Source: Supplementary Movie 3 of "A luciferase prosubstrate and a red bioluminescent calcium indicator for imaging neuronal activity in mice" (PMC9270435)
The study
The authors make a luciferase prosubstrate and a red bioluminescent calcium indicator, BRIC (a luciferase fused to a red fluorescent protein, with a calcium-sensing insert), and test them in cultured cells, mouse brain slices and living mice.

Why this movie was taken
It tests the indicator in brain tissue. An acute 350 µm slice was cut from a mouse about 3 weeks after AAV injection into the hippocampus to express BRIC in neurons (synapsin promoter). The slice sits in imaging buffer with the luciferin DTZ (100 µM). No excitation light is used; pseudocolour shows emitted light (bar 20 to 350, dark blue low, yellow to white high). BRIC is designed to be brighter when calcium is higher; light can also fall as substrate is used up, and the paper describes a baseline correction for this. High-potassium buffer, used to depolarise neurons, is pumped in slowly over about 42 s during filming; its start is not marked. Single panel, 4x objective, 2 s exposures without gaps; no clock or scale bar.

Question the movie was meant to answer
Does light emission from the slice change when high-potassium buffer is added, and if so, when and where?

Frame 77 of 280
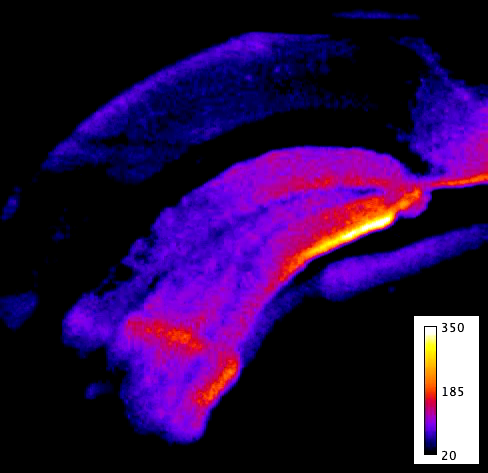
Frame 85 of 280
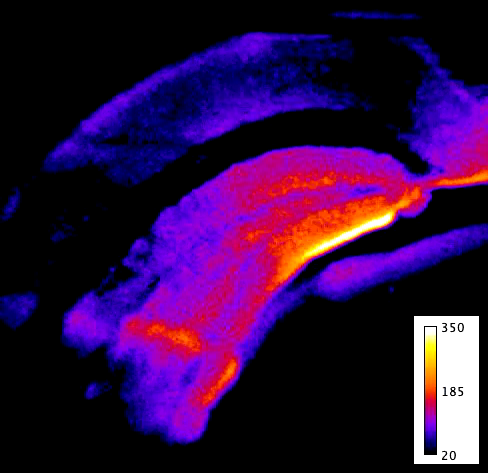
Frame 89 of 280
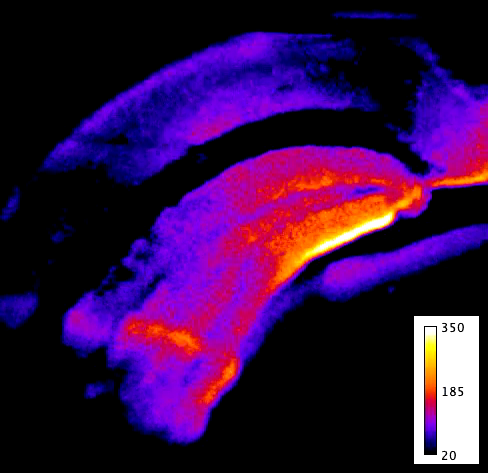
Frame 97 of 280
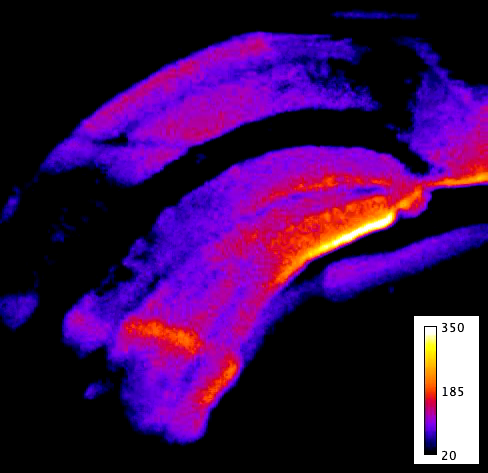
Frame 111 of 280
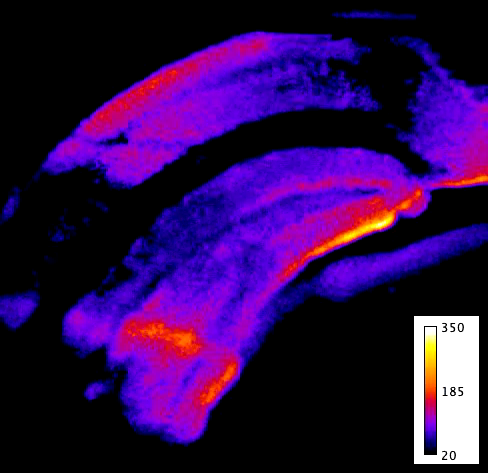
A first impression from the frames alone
A smooth deep-to-surface calcium front crosses the cortex, with no marked local stimulus. Frames: light rises first beside the white matter above the crown (clear by frames 80 to 85), widens through the middle layers and lateral deep cortex (89 to 97), and the surface band peaks last (about 104 to 113). At the surface, the last bright stretch is the lateral one. Known: spreading depolarisation moves at a few mm/min and high potassium can trigger it. Inference: bath potassium may have ignited a focus in deep cortex that then spread, so this could be a bioluminescent recording of spreading depolarisation. The dark white matter separates this focus from the hippocampus, so it probably started independently. Staggered potassium entry could give the same order.

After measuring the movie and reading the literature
Potassium-triggered light front climbs through cortex from below
After extra potassium was added to one glowing mouse brain slice, a strong rise in light began in the deepest cortex and moved up and sideways over about 20 seconds; it resembles a spreading depolarisation, but uneven arrival of the potassium has not been ruled out.

One test came out partly against the favoured reading, so it goes first. If the front only followed uneven potassium arrival, the weak rise before it should share its order. In 14 of 20 strips across the cortex that weak rise is indeed earlier in the deep layer, by 3-9 frames over the crown; in 4 lateral strips it is earlier at the surface. Uneven arrival therefore stays open for the layer order. Electrodes, a receptor blocker and reversed perfusion would settle it and cannot be had from this file.

The observation itself is there. Cortex brightens in two steps: a slow rise of about 15-33%, then a steep, roughly two- to three-fold rise. The steep step is earlier in deep cortex than at the surface in 17 of 18 measurable strips, and all 17 run deep, middle, surface; the exception is far lateral. Over the crown, half-rise moves from frame 85 to 95, about 20 s. A different baseline gives the same count. All strips come from one slice. The lateral surface band fades last.

The word "smooth" needs narrowing. The upper half lights almost together, steepest-rise times bunch, and no single-speed wave fits well.

What still favours a regenerative front such as spreading depolarisation (about 45%) is the sideways order. Along the deep layer, front time follows position closely (rho -0.81), whereas slow-rise time neither follows position nor predicts the front. The 30 mM potassium dose is strong. Speed does not help: with pixel size inferred as 5.5-11 micrometres, estimates run from about 0.9 to 6 mm/min, overlapping published values too widely to discriminate. Uneven arrival and layer-specific thresholds each hold about 25%.

A start independent of the hippocampus is not shown. The hippocampal crown beneath rises 6-7 frames earlier and the gap is clipped to black.

The paper reports only that slices brighten. Supplementary Fig. 13 averages 16 areas from 5 slices and shows stills of another slice; calcium-insensitive BREP slices stay flat. No front is described. In cultured neurons potassium acts at once: 21 of 21 cell groups share one half-rise frame, though one of 6 raw patches shows no jump.

The nearest paper shows depolarisation starting in layer 4 under a bath-wide stress. The deep start after bath potassium is unusual, since depolarisation generally favours superficial layers. With one slice and an unproven mechanism, this is a lead.

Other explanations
1. Staggered potassium arrival, by flow or diffusion. About 25% (raised). For: slow rise deep-first in 14 of 20 strips; slow rise stronger over the crown (1.29-1.33) than lateral deep cortex (1.15-1.19). Against: along the deep layer slow-rise time does not predict the front, and 4 lateral strips have opposite orders. If the sharpness fall at frames 32-52 marks the pump run, the front came after it ended (inference).
2. Graded threshold: bath potassium depolarises all layers directly, and each crosses its calcium-entry threshold at its own time. About 25%. For: upper layers nearly synchronous, poor single-wave fits. Against: continuous change along one layer. Neither cell type nor depth in the slice can be tested here.
3. Artefact (scattered hippocampal light, focus, background subtraction, compression, or pH, to which BRIC is sensitive, Fig. 2d). About 5% for the whole front. For: the first deep glow at frames 76-82 coincides with the hippocampal rise; defocus overlaps the slow rise. Against: deep cortex keeps rising at frames 83-97 while the hippocampus is flat or falling; gains are about two- to three-fold; calcium-insensitive BREP slices stay flat on average, though no BREP cortex was plotted layer by layer.

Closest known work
Nearest: PMC5736969 (opened). Rat barrel cortex slices under oxygen-glucose deprivation, a bath-wide trigger, ignite depolarisation in one layer (layer 4) and it spreads vertically at 4.0 and along the layer at 1.7 mm/min. Same: bath-wide trigger, layer-specific start, spread across layers. Different: trigger, starting layer, electrical and intrinsic optical proof. What is left as new: a deep-layer start after whole-bath potassium, seen with a bioluminescent calcium indicator, in one slice and without electrical proof.
PMC12136302 (opened): potassium-puff SD in mouse cortical slices, 2.1-2.4 mm/min; local superficial puff, intrinsic optical signal.
PMC8094470 (opened): bath stress ignites cortical foci in 350 micrometre rat slices; potassium SD 1.7 mm/min.
PMC8663723 (opened): SD without focal stimulus in mouse hippocampal slices.
PMC10676372 (opened): in vivo SD usually runs top-down, opposite to this movie.
PMC9410770 (opened): slice model, 2-4 mm/min.
Searches found no bioluminescent recording of SD; titles and abstracts in the open library only.

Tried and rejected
One constant-speed wave over the whole cortex (R2 0.59) and a plane front (0.57): poor fits. My earlier claim that the slow rise has no depth order: rejected by the strip count, 14 of 20 deep-first; the wide-band average (half-times 54.7-58.4) had blurred it. Potassium-arrival order as the cause of the sideways order: not supported, but not excluded for the layer order. Drift and repeated frames: excluded. Compression: a 30-frame refresh exists but does not explain a 7-10 frame ordered lag. Supplementary Fig. 13 scale bar: makes the BREP hippocampus about 1.5 mm wide, too small, so not used (inference). White-matter crossing: clipped at the bar minimum, not testable. A second medial rise near frames 149-165 was not pursued.

